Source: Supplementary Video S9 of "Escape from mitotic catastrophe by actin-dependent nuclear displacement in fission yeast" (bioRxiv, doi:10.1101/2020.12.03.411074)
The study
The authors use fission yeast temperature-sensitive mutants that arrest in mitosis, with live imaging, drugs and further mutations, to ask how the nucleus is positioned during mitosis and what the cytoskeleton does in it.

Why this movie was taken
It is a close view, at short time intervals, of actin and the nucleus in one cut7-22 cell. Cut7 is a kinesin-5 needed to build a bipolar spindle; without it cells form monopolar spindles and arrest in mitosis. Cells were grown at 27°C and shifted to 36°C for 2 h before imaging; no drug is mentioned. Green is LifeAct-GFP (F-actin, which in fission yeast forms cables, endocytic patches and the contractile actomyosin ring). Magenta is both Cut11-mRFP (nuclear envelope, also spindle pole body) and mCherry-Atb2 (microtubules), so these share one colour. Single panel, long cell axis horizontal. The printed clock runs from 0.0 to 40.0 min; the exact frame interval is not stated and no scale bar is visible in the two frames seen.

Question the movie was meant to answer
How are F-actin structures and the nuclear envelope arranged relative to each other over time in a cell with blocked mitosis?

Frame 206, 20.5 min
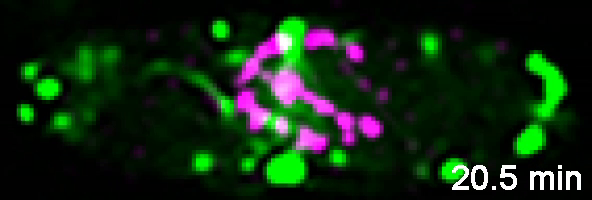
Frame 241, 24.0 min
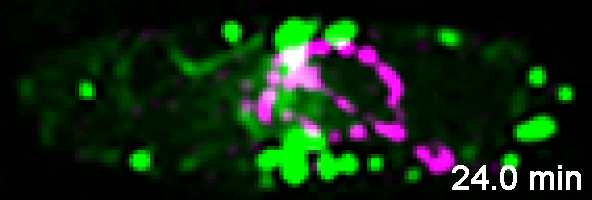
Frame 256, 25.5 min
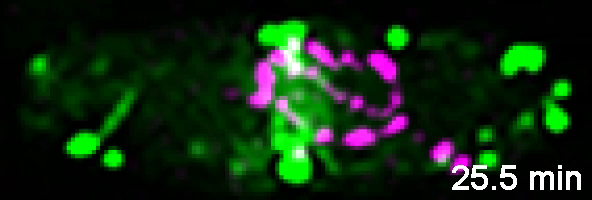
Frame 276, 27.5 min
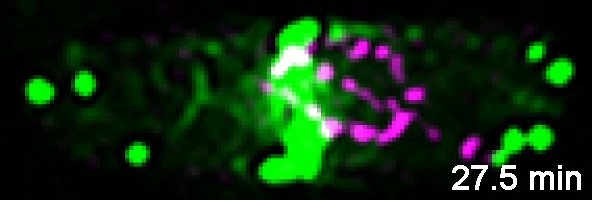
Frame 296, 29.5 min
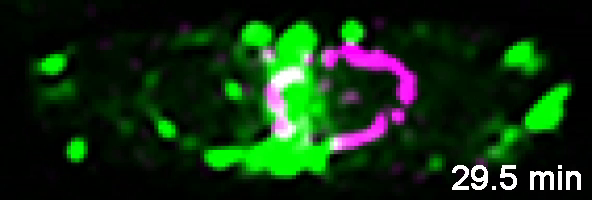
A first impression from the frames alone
The nucleus leaves the cell centre as medial actin grows, with filaments concentrated on the side it vacates. Seen: most of the shift occurs at about 21-29 min, during a rise in medial LifeAct that stays at mid-cell. Cables and short fibres next to the medial actin are more evident on the trailing side, including a fan of short fibres at about 30.5-33 min, while cytoplasm ahead has few. The nucleus does not slip back when the protrusion disappears. Inference: ring-associated filaments may push the nucleus or fill the vacated space and act as a ratchet. The nucleus might instead be moved by microtubules, with cables then growing into free space.

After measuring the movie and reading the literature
Nucleus slides aside as division-ring actin builds up
In one yeast cell stuck in mitosis, the nucleus slid to one side as actin built up at the cell middle, but the extra filaments behind it were brief, mostly close to the ring, and not clearly repeated in two other cells, so they do not show what moved it.

Without kinesin-5 Cut7, fission yeast cannot build a two-ended spindle, and the nucleus often drifts off centre before division. The first reader saw the nucleus leave mid-cell as medial actin grew, with filaments concentrated behind it, and asked whether they push or ratchet it.

What counts against a causal reading comes first. Force was not tested: that needs acute cutting of cables or ring, and many cells. The lag test was run and failed: the bias best follows nuclear velocity at 3-5 min, but chance alignment gives p=0.11-0.26. And 0 of 2 other displaced cells, S2 and S10, show a trailing excess far from the ring; both lean to the leading side.

The movement is real in this cell. Movie S9 has 81 distinct images at 30-s spacing. Between 15-20 and 27.5-30 min the trailing edge moves 49 px and the leading edge 31 px, while medial actin stays in place and nearly doubles in displayed brightness. Medial actin begins to climb near 15.5 min, the nucleus to move near 19-19.5 min. The nucleus does not slip back after the protrusion vanishes, but an envelope remnant reappears behind the closing ring.

The filament bias is real but brief. There is none before 18 min; at 20-30 min trailing cytoplasm has more ridge-like actin in 17 of 20 images, and by 30.5-35 min in 4 of 9. As the nucleus moves, the trailing strip comes close to the bright ring and the leading strip moves away. At equal distances a small ridge excess survives at 20-30 min, mean actin is equal, and at 30-35 min the leading side is brighter. The fan at 30.5-33 min sits beside the ring, in space already vacated. So vacated ring-side space explains most of the bias; pushing is not excluded, since cable tips touch the trailing envelope at 19.5-21 min.

Microtubules alone are unlikely: a tubulin mutant also displaces its nucleus, and 0 of 38 such cells do so in LatA (Fig. S1D).

The paper already reports the movement, its timing with ring assembly, and its loss with LatA or cdc12 but not for3 mutation, which are the reader's proposed formin tests. Fig. 2F shows trailing cables and Fig. 4D draws them pushing. The published version, PMC7814194, leaves the origin of the imbalance open. What is left is a one-cell measurement and a caution about reading force from where cables lie.

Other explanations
1. Trailing cables push the nucleus (authors' hypothesis), about 30%. For: tips at the trailing envelope at onset; formin and myosin genetics; the ring-flanking zone bias steps at 19 min (17.5-20), although the nucleus covers its right half. Against: outside-nucleus bias step poorly timed (18.5-26.5 min); no far trailing excess in 0 of 2 other displaced cells. Not excluded: push need not scale with visible cable density.
2. Microtubule protrusion as sole cause, about 3%. For: a magenta bead runs to the leading side at 21-27.5 min, during the shift. Against: a tip pushing on that end should drive the nucleus the other way (inference); the tubulin mutant nda3-1828 also displaces (about 48% of 33) and 0 of 38 do so in LatA (Fig. S1D). The protrusion is on the leading side in S2, trailing in S10.
3. Ring closure squeezes the nucleus: later acceleration, not onset; cdc7-24 reduces but does not abolish movement. Fits the 34-40 min advance of the right edge.
4. Ratchet: untested. The nucleus does not return, but a closing ring alone would block it.
5. Artefact: drift unlikely (ring fixed); saturation, patch masking and unknown focus or projection remain.

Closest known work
Nearest: PMC7814194 (opened), the published version. Same displacement, actin dependence, cable contact and imbalance model; it says how the imbalance arises 'remains elusive' and lists by-product of normal actin rearrangement as a caveat. Left as new: only a side-bias measurement in one cell, and its shrinkage at equal distance from the ring.
PMC8015250 (opened): actin-cable-dependent nuclear movement without microtubules, but interphase, For3-dependent, toward growing tips, without actin-polymerisation pushing or myosin V pulling.
PMC2953530 (opened): actin-dependent nuclear fission and ruffling without spindles in cdc11-119; no actin structure seen at the nucleus.
Huang et al. 2012 (non-medial cables join the ring), cited by the source, not opened.

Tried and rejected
Convex-hull centroid: jumped when the broken envelope split; replaced by edge percentiles. Left edge after 31 min: contaminated by the remnant; area fractions used. Zones flanking the ring (+0.060, CI 0.039-0.080 at 20-30 min): rejected as proof because the nucleus covers the right zone. Ring-adjacent raw green: left exceeds right already at 0-18 min (+8.5), so not specific. Lag claim: bias best follows velocity at +3 to +5 min, but p=0.26 and 0.11 against circular shifts, so dropped. Whole-compartment bias in other cells: S2 none at 0-30 min, a late excess on its leading side (30-45 min), S10 opposite throughout; confirmed far from the ring. Green in S2 and S10 faintly shows the magenta structures, so magenta was masked in a check. The detector reads zero after LatA in S5, so it responds to actin.

